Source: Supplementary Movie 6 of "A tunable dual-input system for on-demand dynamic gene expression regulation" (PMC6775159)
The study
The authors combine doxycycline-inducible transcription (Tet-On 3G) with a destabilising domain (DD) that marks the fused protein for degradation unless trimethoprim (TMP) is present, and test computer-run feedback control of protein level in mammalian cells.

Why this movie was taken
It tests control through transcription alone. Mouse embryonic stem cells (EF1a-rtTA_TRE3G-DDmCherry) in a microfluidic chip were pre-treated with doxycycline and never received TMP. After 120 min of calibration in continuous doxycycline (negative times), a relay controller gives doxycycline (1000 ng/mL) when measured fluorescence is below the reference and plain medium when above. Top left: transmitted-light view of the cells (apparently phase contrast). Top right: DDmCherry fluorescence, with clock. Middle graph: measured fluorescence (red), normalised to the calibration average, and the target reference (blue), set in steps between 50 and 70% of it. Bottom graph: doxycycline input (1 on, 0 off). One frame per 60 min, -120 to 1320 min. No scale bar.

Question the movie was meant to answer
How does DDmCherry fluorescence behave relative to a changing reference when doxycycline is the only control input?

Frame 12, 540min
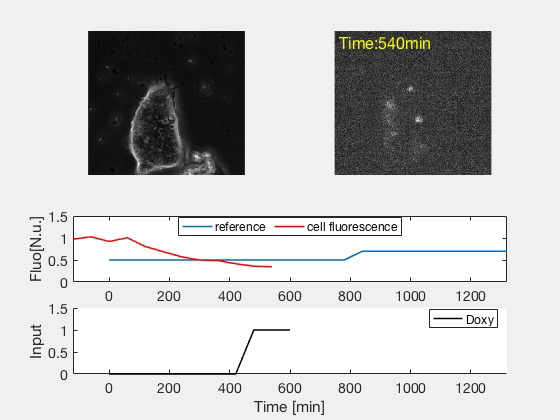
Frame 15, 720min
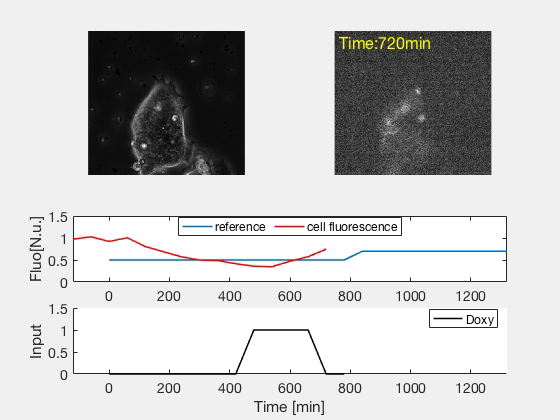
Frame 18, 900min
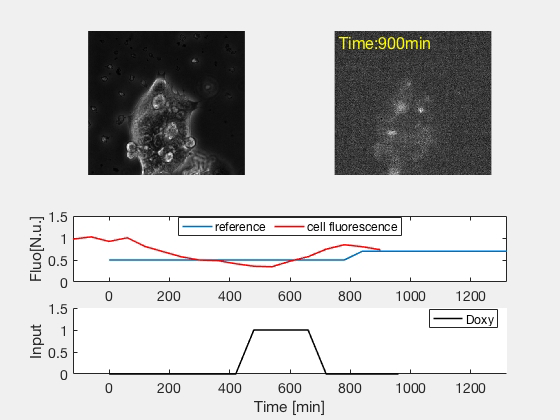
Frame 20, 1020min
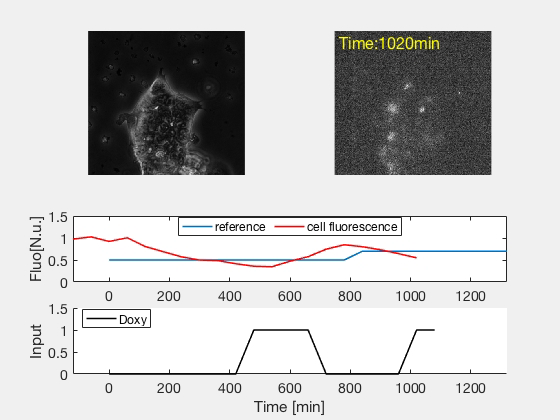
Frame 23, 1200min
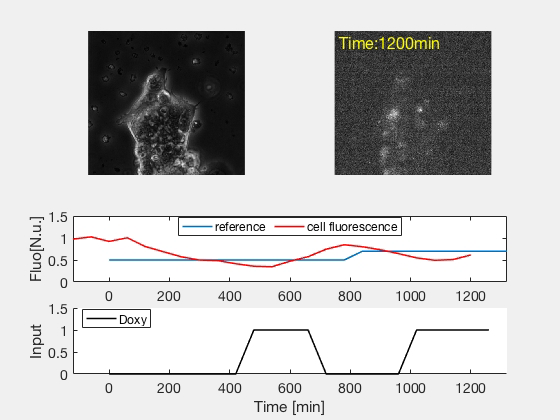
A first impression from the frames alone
The two recoveries do not fit one turnover rate and one induced synthesis rate: the first is faster than the apparent decay allows, the second is not. Seen: after the first low the level rises from about 0.34 to 0.85 in 4 h, although doxycycline is off for the second half. After the second low it rises only from about 0.50 to 0.73 in 4 h with doxycycline on throughout. Inference from a simple synthesis-minus-loss model with an induced plateau of 1.0: the apparent 4-5 h half-life predicts at most about 0.62-0.67 after 4 h in the first recovery, even with instant full induction. Reaching 0.85 needs a half-life of about 2 h or less, or synthesis above the calibration rate. The second recovery fits the slow rate (predicted about 0.73), but with a 2 h half-life it should have reached about 0.87. A constant background does not change the recovery prediction, because it leaves the rate of approach to the plateau unchanged. Induction strength or turnover therefore probably changed between pulses, for example by a burst after the drug-free period, later TRE3G silencing or stress, or a change in the measured cell population.

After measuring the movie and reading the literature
Second doxycycline recovery is smaller; cause unresolved
When doxycycline was returned twice to a stem-cell colony, its average red signal rose about half as much the second time, but the protein's known fast turnover and a delayed response make the first rise ordinary, and whether the cells really responded less the second time cannot be told from these movies.

Not testable here: whether the second response was truly weaker. That needs a constitutive second colour, per-cell tracks or mRNA, and the movies have none. Measurements against my preferred reading are included below.

Seen: in this one colony the plotted red signal rises 0.34 to 0.84 in 4 h after the first low and 0.49 to 0.74 after the second. My remeasurement from the images shows a larger first rise at 5 of 5 mask thresholds. The one comparable colony, movie 4, also doxycycline-only, shows the same in its mean, so 2 of 2. In summed signal it holds in 1 of 2: movie 4 reverses.

One premise of the first reader fails. The slow decline was taken as protein turnover. Measured with synthesis blocked, unstabilised DDmCherry falls to half or below in 2 h (Fig. 1g), and the authors' model uses 0.51 per hour. The colony's slow decline is more simply continued synthesis after drug removal (inference; reporter mRNA was undiminished at 2 h, under cycloheximide). The first recovery is then ordinary: 0.91 expected, 0.84 plotted. It continues after drug removal because the response lags about 2 h.

The remaining puzzle is the second recovery: 0.93 expected with instant induction, 0.74 plotted. My image measurement ends higher, 0.81-0.96 of calibration depending on mask, close to the first peak, but the last frames' scaling is uncertain. One fixed model with a lag fits the movie 6 trace as well as one with a changed second pulse, though loosely: it predicts rises of 0.42 and 0.38, and its scatter yields the observed gap in about one run in twenty, rarer if noise is smaller.

Against no change: the joint fit of both plotted traces prefers a second pulse at 0.69 strength, movie 4 alone about 0.6, and movie 6 corrected for area with growth allowed 0.52. Movie 4 corrected for area shows no preference. Mask growth does not explain movie 6. Phase sharpness and a stationary bright object in movie 4 show no gross drift. The verdict changes with normalisation, so I give no change in the cells about 60% and a truly weaker second response about 25%.

Both traces are printed as Fig. 3d and 3f; the passages read mention slopes and oscillations, not this comparison. Known Tet-promoter silencing works over days or clones. Only the unremarked comparison is new, and it rests on two colonies.

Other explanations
(a) Weaker real response at the second pulse (silencing, stress, less drug reaching cells): about 25%. For: 2 of 2 plotted traces; the joint fit (0.69); movie 4 alone (0.6-0.61; AICc -96.0 to -118.7); movie 6 area-corrected with growth free (0.52; -87.5 to -102.6). Against: movie 6 trace alone; movie 6 area-corrected without growth (1.08; -80.5 to -77.0); movie 4 area-corrected, with or without growth (-104.7 to -101.8; -103.9 to -102.8).
(b) First-pulse burst or above-calibration synthesis: about 5%. Against: measured turnover makes the first rise ordinary. For: model undershoots the 780-900 min peak by about 0.1; summed signal 1.35 of calibration, but the colony also grew.
(c) Focus, lamp or scale drift alone: about 10%. Colony phase sharpness is flat from 420 min (0.17-0.19) and debris sharpness rises; in movie 4 a stationary bright object stays within 0.95-1.15 from 240 min (noisier before, 0.72-1.17). This argues against gross drift, but fluorescence focus has no reference in movie 6.
Missing: constitutive colour, per-cell tracks, mRNA, raw images. None can be run here.

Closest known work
PMC6775159 (source, opened): same traces, same turnover; what is left is only the first-versus-second comparison.
PMC2654015 (opened in passages): nearest mechanism; a TRE promoter is silenced after transiently reduced expression. Differs: Tet-Off, about a week, a fraction of 1.4x10^-3 to 9.4x10^-2.
PMC11803382 (opened in passages): Tet-On 3G/TRE3VG silencing in human iPS cells and cardiomyocytes; clonal and differentiation timescale.
PMC1888723 (abstract only): Ptet silenced in neurons when inactive.
Seven searches showed no paper on repeated hour-scale doxycycline pulses; Fracassi 2016, the method source, was not found or read.

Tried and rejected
Mask growth as the explanation for movie 6: rejected, the asymmetry survives 5 of 5 thresholds with little area change within each rise. My earlier emphasis on it is withdrawn; it remains plausible for movie 4 (area 1.14 to 1.79 at the middle threshold, unstable at other thresholds). Gross defocus: not seen. Raw display intensity: unusable, rescaled per frame. Fixed-area sum correlates only 0.59 with the plotted trace in movie 6, so it is not a substitute. The first reader's plateau-1 arithmetic reproduces, but its slow turnover is contradicted by Fig. 1g. A check failed on a module and a check printed nothing; neither is evidence.

